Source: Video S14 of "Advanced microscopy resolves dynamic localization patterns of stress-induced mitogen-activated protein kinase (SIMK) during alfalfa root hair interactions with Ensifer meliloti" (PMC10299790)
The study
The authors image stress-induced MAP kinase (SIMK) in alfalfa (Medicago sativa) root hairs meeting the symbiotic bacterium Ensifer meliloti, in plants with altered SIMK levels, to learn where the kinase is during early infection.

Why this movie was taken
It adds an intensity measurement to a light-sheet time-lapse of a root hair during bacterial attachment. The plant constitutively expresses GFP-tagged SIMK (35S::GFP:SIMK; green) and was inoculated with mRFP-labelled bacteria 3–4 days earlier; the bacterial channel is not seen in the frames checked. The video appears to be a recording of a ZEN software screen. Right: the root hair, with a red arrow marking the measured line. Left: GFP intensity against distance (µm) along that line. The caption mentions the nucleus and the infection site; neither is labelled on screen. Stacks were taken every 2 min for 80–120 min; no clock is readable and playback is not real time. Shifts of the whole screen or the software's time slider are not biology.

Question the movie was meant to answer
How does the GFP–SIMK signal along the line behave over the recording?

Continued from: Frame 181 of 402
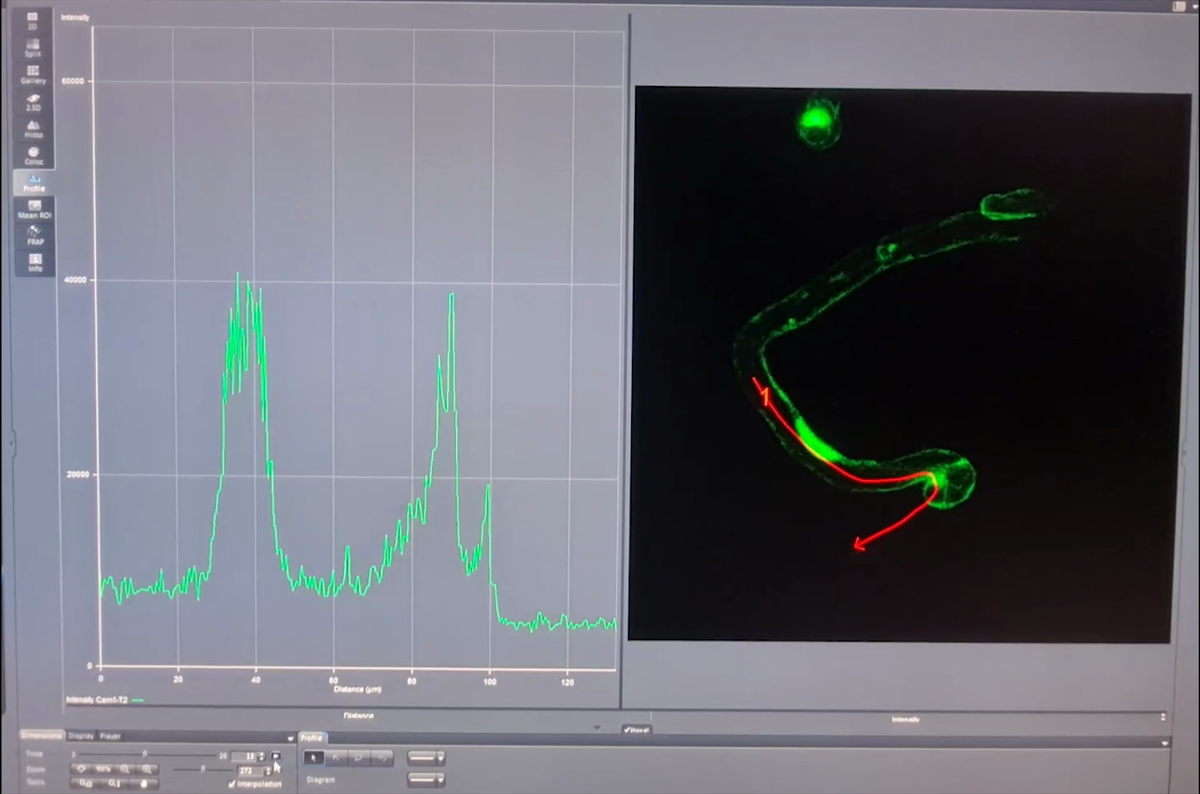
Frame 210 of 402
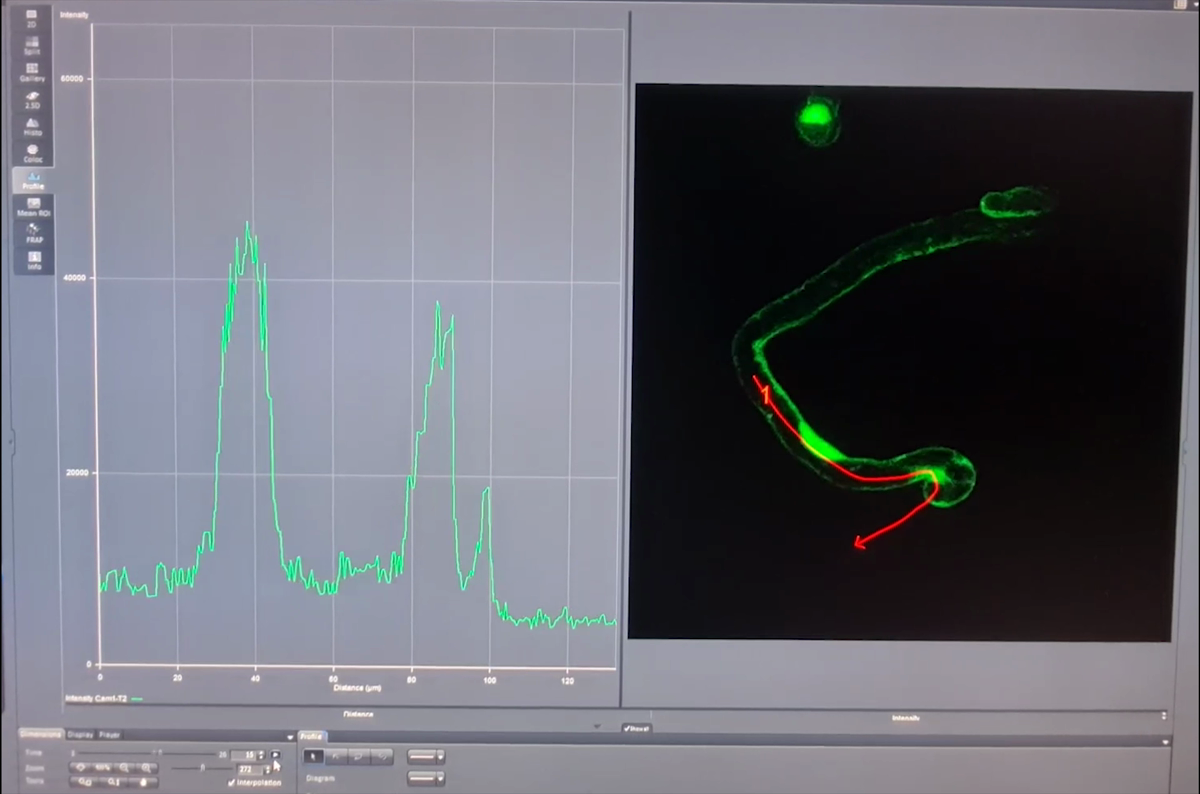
The probable nucleus nearly halts over three new profiles, about 6 minutes, while cytoplasm gathers on the neck side of the hook. Its leading flank advances only about 1 µm and its trailing flank stays near 44 µm, so the baseward movement remains intermittent. Its peak recovers from about 41,000 to 46,000, which weakens the possibility of lasting SIMK loss. A small shift relative to the line explains the dip and recovery more simply than export and re-import.

The hook peak stays at 37,000–38,000, but its main spike moves from 90 to 87 µm. The long ramp in the neck contracts into a broader patch beginning near 78 µm, while the gap beyond the patch dims to about 8,000 as a clearer, probably vacuolar, space appears. This suggests cytoplasm regrouping rather than SIMK accumulation. The edge layer dips to about 16,000 and returns to 19,000.

Beyond the bend, the ring-like clump vanishes and a bright band comes and goes, confirming rapid streaming. Cytoplasm also thickens along the inner wall between nucleus and bend, perhaps only in passing.

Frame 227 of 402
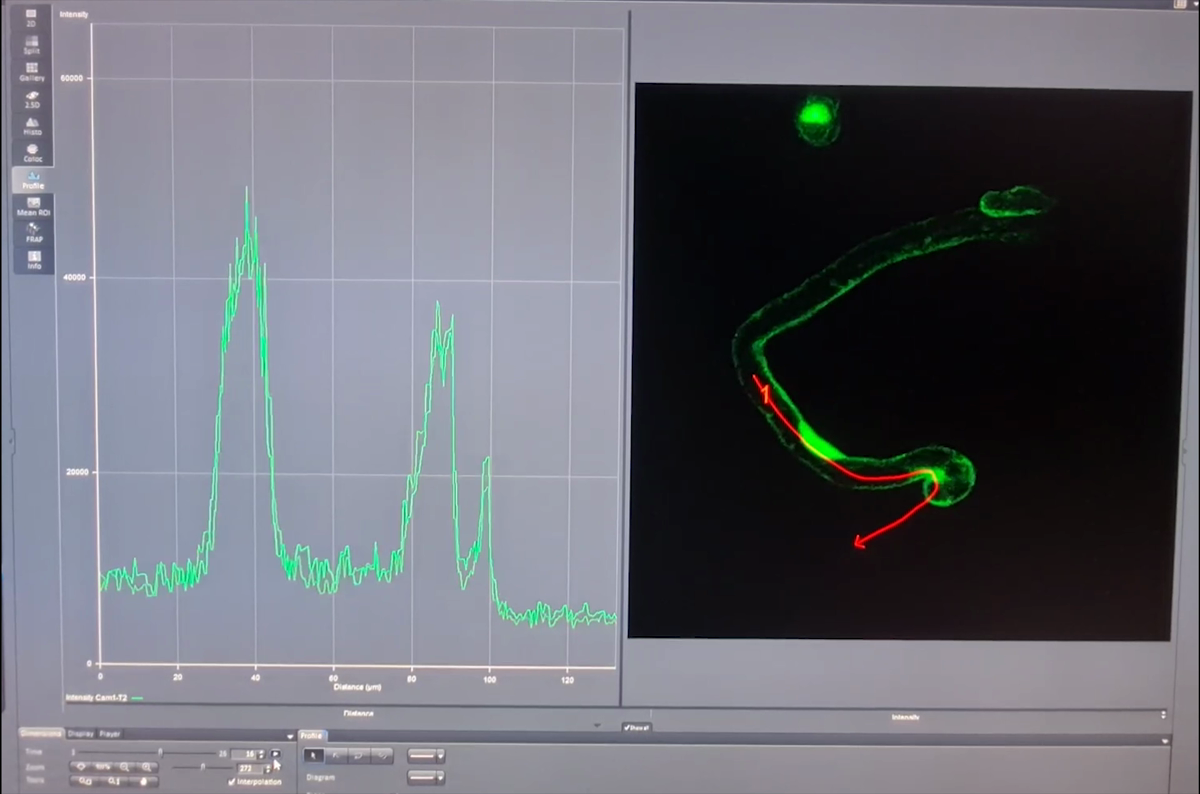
The probable nucleus barely moves over one new profile, about 2 minutes, and the two GFP–SIMK pools stay in place. The old and new curves are briefly superimposed, and this overlap shows how small the change is: the leading flank of the body differs by only about 1 µm, probably baseward, and the trailing flank by less. The body's maximum rises from about 46,000 to 49,500, but only in a narrow spike near 38 µm, so local sampling by the line remains more likely than SIMK import.

The hook patch falls slightly, from about 38,000 to roughly 35,000–36,000, while the edge layer rises from 19,000 to about 22,000. Both changes lie within their earlier swings, and they fit cytoplasm regrouping around the hook's dark, probably vacuolar, spaces rather than transfer of SIMK to the membrane.

The cytoplasmic band along the inner wall between nucleus and bend persists, so it is more than a momentary pulse, although a role in nuclear positioning is still a guess.

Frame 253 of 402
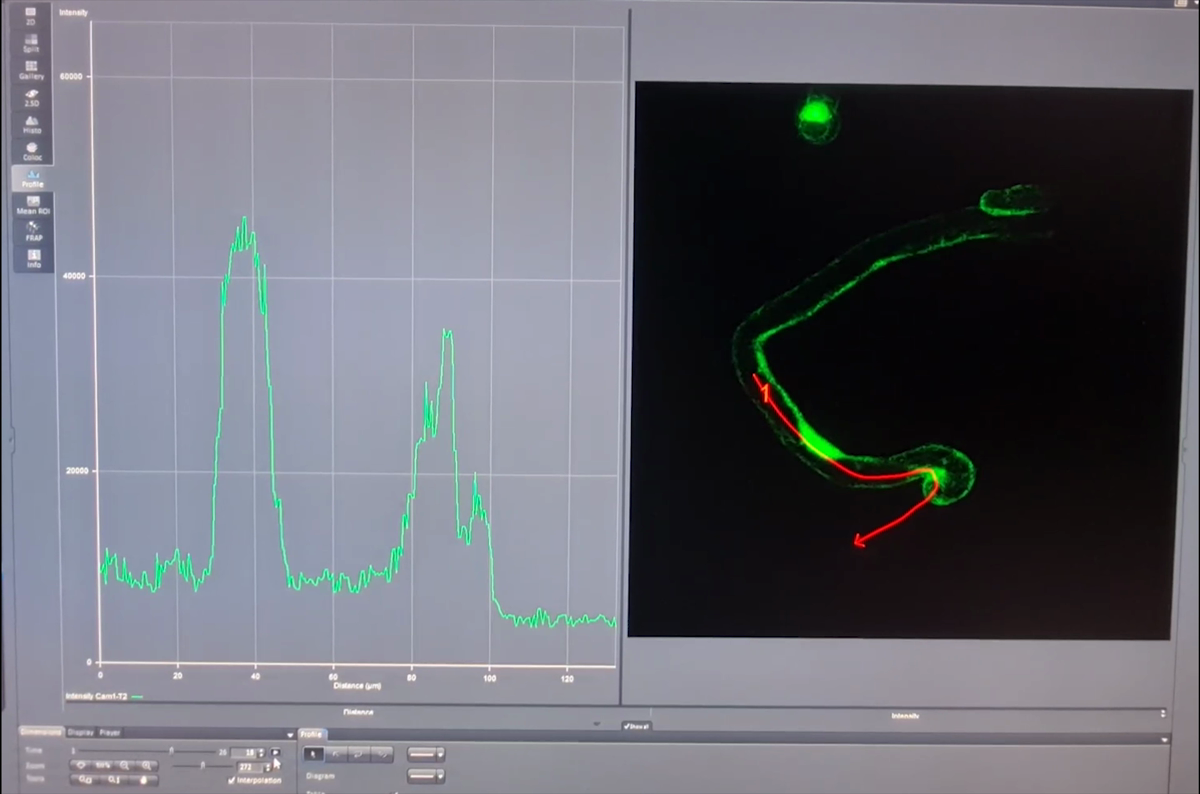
The probable nucleus stays nearly parked while cytoplasm draws into one long band along the inner wall. Only one new stack is shown, about 2 minutes after the last. The body's leading flank holds near 30 µm and its trailing flank slips perhaps 1 µm tipward, giving a broader, flatter peak near 46,000 instead of a 49,500 spike. That supports local sampling rather than SIMK import.

The GFP–SIMK-bearing band now runs almost unbroken from the body past the bend into the older shank, where scattered clumps and loops lay before, while the opposite wall stays faint. To form within one stack interval, streaming strands have probably merged quickly into one thicker track, perhaps along actin bundles, but it forms without moving the nucleus, so it need not be a pulling cable.

In the hook, the patch splits into peaks of about 29,000 and 34,500, the gap beside it fills to about 12,500, and the edge layer drops to 20,000. Cytoplasm is regrouping again, with no lasting SIMK gain at the membrane.

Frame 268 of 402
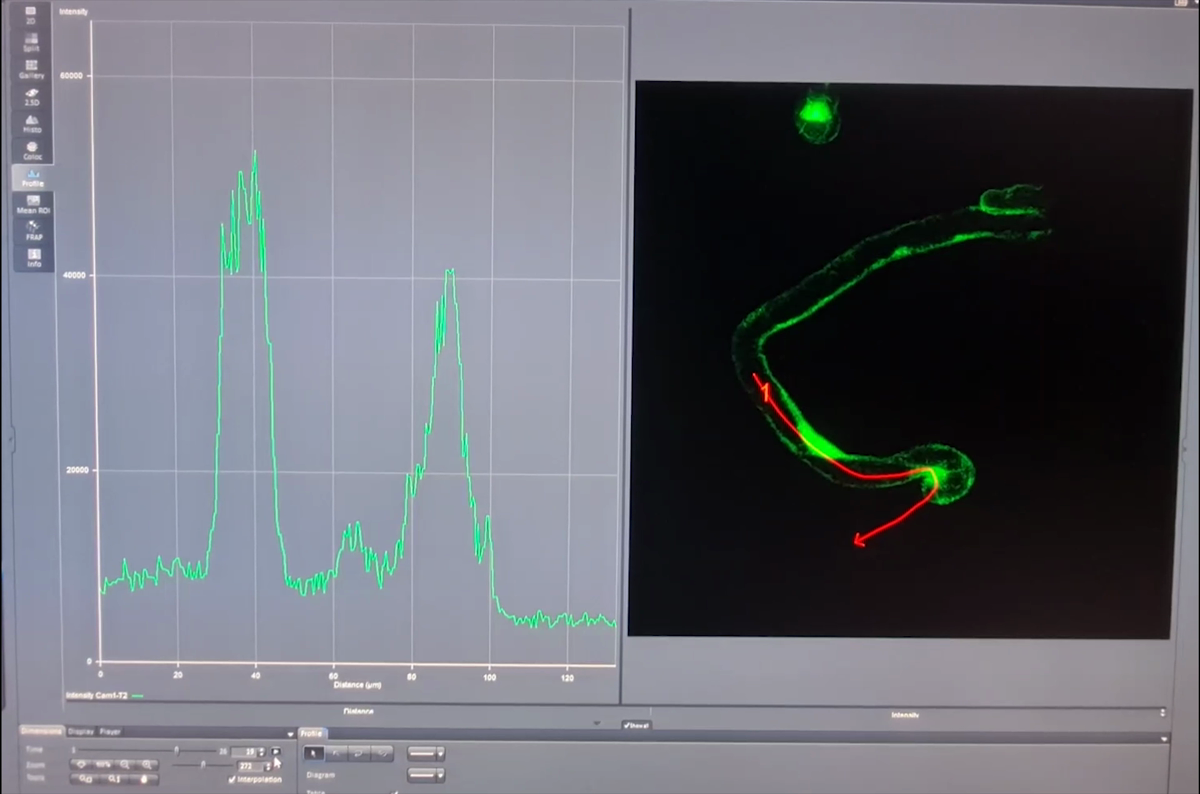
Cytoplasm regroups in the hook while the probable nucleus stays parked, and both GFP–SIMK peaks rise in the same step. One new profile appears at the start and is then held, so this is probably about 2 minutes. The body's flanks stay near 30 and 45 µm, but its jagged maximum climbs from 46,000 to about 52,500. The hook's split peaks give way to one near 40,500 at 90 µm.

The shared rise argues against transfer of SIMK from one pool to the other, and the unchanged shank signal near 9,000 argues against a general brightening. Still, both values fall close to earlier highs, so local sampling and cytoplasmic packing remain likelier than new SIMK accumulation.

The edge layer falls to about 15,500 as the hook patch becomes more compact, and a small 14,000 peak near 66 µm is probably passing cytoplasm. The inner-wall band persists but thins at the bend, again without moving the nucleus.

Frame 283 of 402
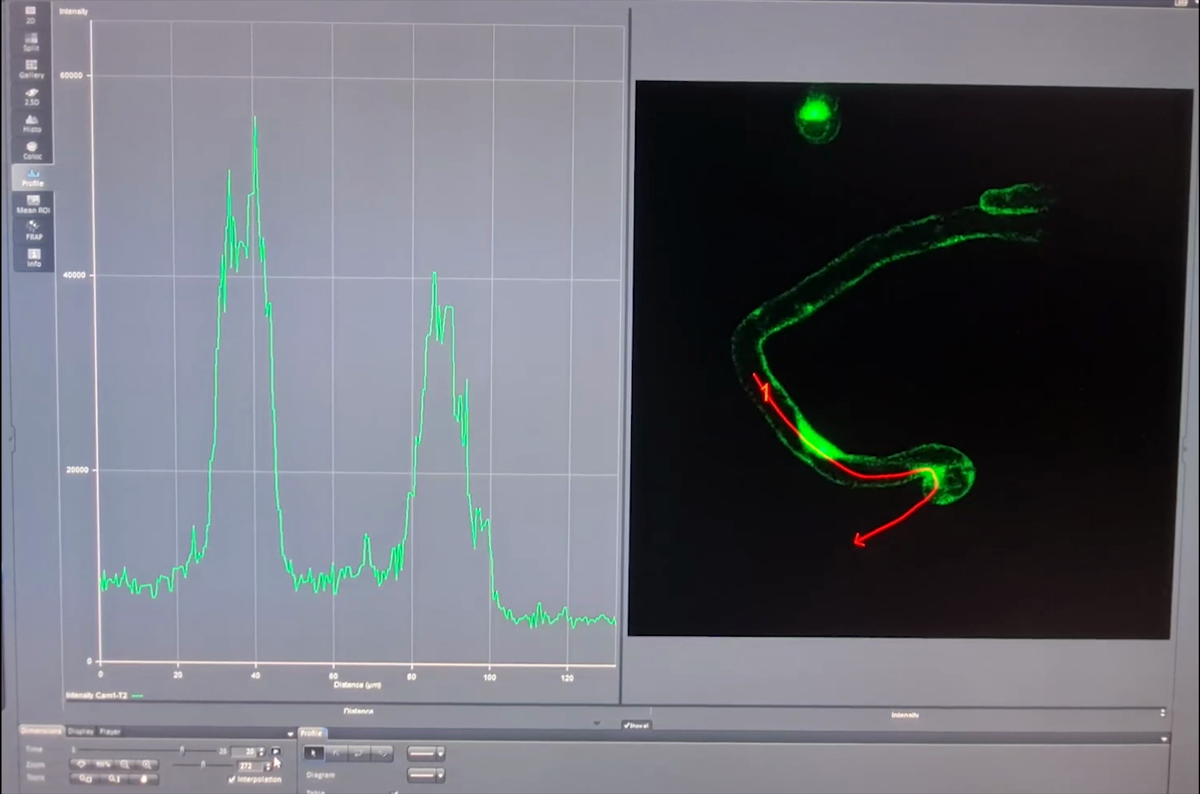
The long inner-wall band of cytoplasm breaks up beyond the bend while the probable nucleus stays parked. Only one new profile appears, then is held, so this is probably about 2 minutes. In the older shank, GFP–SIMK returns to thin, beaded cytoplasm along both walls, with a few clumps near the bend. The part of the band next to the nucleus survives. The longer track was therefore a passing state of streaming, and its loss without nuclear movement further weakens the idea that it pulled on the nucleus.

The body's flanks stay within about 1 µm of their former places. Its maximum reaches about 56,000, the highest yet, but only as a narrow spike near 40 µm beside a dip to 41,000, so this does not show SIMK import. The hook peak holds near 40,500 but shifts from 90 to 86 µm and broadens. Dark, probably vacuolar, spaces crossed by strands now fill more of the hook, pushing its cytoplasm neckward. The edge layer is a shoulder near 15,000, again with no membrane gain.

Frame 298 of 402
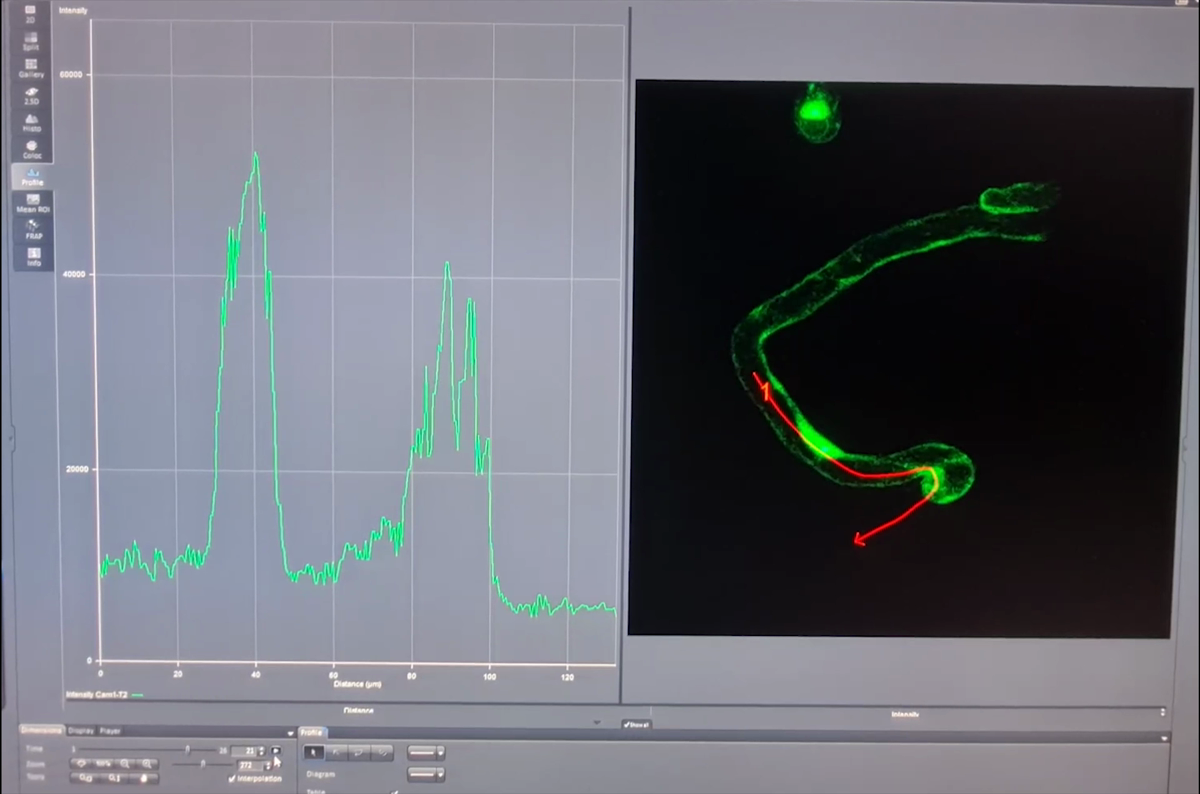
Cytoplasm spreads back across the hook toward the cell edge while the probable nucleus stays parked. Only one new profile appears, then is held, so this is probably about 2 minutes. The hook's GFP–SIMK peak, centred near 86 µm, gives way to two, about 41,500 at 89 µm and 38,000 at 95 µm, reversing the neckward shift. The signal here is broader but hardly higher, which fits cytoplasm regrouping between vacuolar spaces better than a clear SIMK gain. The edge layer reappears near 23,500, within its earlier swings, and a low ramp of 11,000–15,000 returns in the neck.

The body's flanks hold near 30 and 45 µm, and its jagged top becomes one smoother peak near 52,500, so the 56,000 spike did not last. In the older shank, inner-wall cytoplasm thickens again into long streaks, showing how quickly streaming tracks break and re-form without moving the nucleus. Signal in the shank and outside the cell also rises by about 1,000, so changes that small carry no biological weight.

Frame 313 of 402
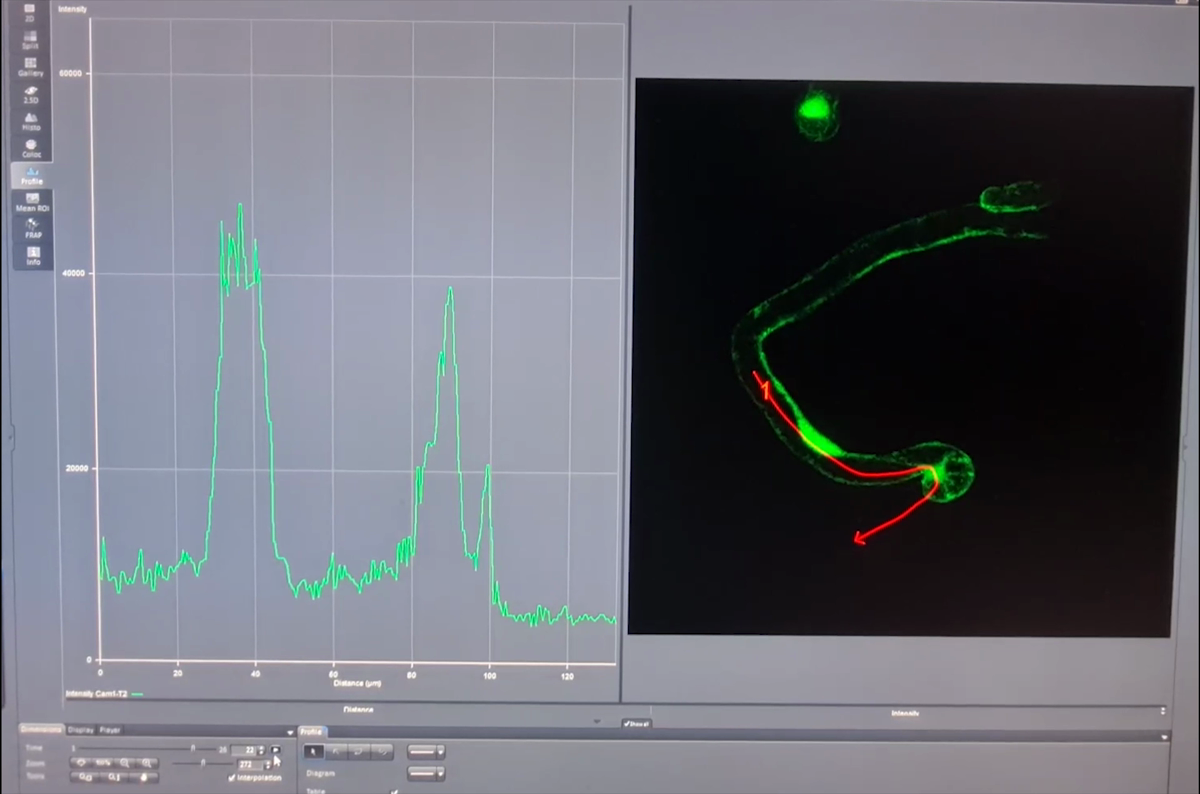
Cytoplasm in the hook draws back into one compact patch with thin strands radiating through dark, probably vacuolar, space. One new profile appears early and is then held, so this is probably about 2 minutes. The GFP–SIMK peak that had spread to 95 µm vanishes, leaving one of about 39,000 at 90 µm. The gap beyond it falls to about 10,000, and the edge layer stands out at 20,500, slightly lower than before. SIMK-bearing cytoplasm is thus regrouping without membrane gain. Actin-supported strands could hold the patch in place, but actin is not imaged.

The probable nucleus loses its smooth 52,500 peak for a jagged plateau of about 38,000–47,000, its trailing flank only about 1 µm baseward. Such a plateau has appeared and recovered before, so local sampling explains it better than SIMK export. Beyond the bend, clumps and streaks clear into a thin, nearly continuous inner-wall lining, which still joins the nucleus-like body. Streaming has again remodelled this track while the body stays nearly parked.

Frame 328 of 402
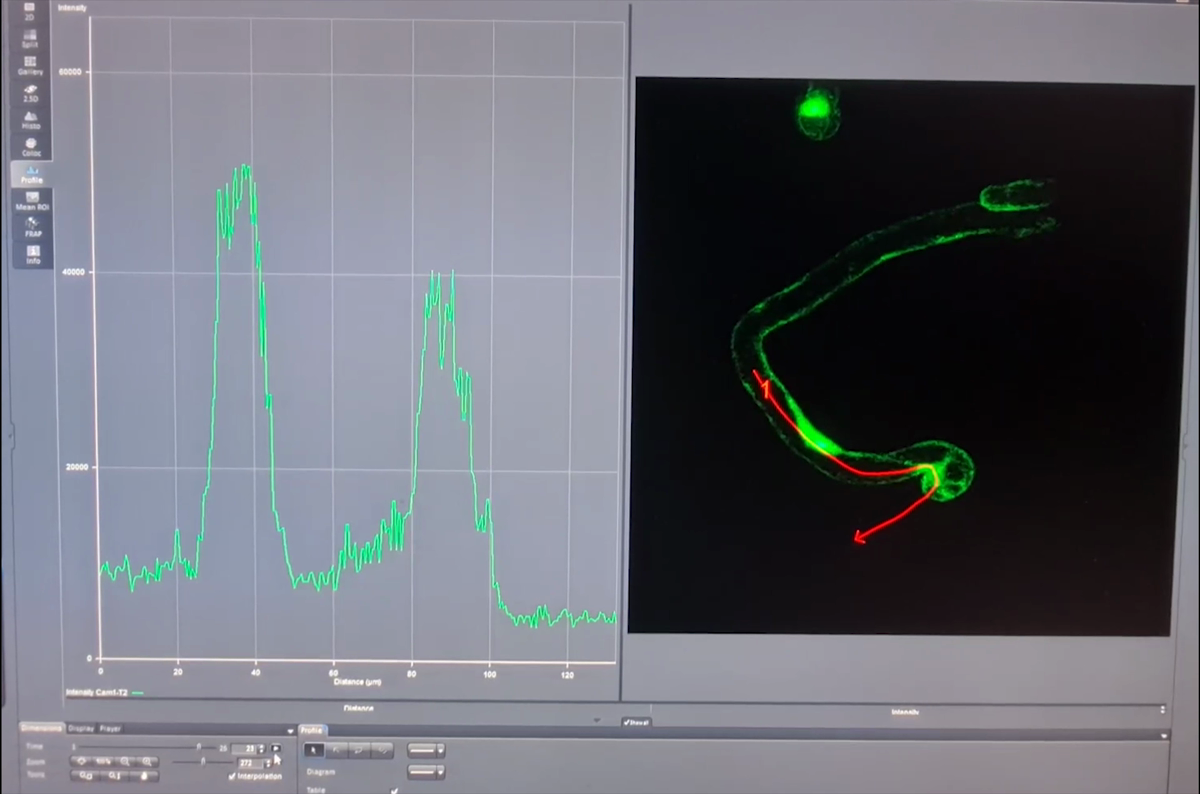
Cytoplasm in the hook spreads out again on both sides of its compact patch, while the probable nucleus recovers its signal without clearly moving. Only one new profile appears, early on, and is then held, so this is probably about 2 minutes. The single GFP–SIMK peak near 90 µm becomes two of about 40,000 at 85 and 90 µm, with a shoulder near 30,000 at 94–95 µm. The line therefore crosses more SIMK-bearing cytoplasm at nearly the same peak brightness, as expected if the strands have gathered around a rounder dark, probably vacuolar, space. The edge layer falls to about 16,500, again without membrane gain, and the neck ramp returns at about 10,000–16,000.

The nucleus-like body's plateau climbs back to about 43,000–51,000 between nearly unchanged flanks. This quick recovery supports local sampling over SIMK export for the previous dip. The thin inner-wall lining beyond the bend largely persists, slightly more beaded as streaming continues.

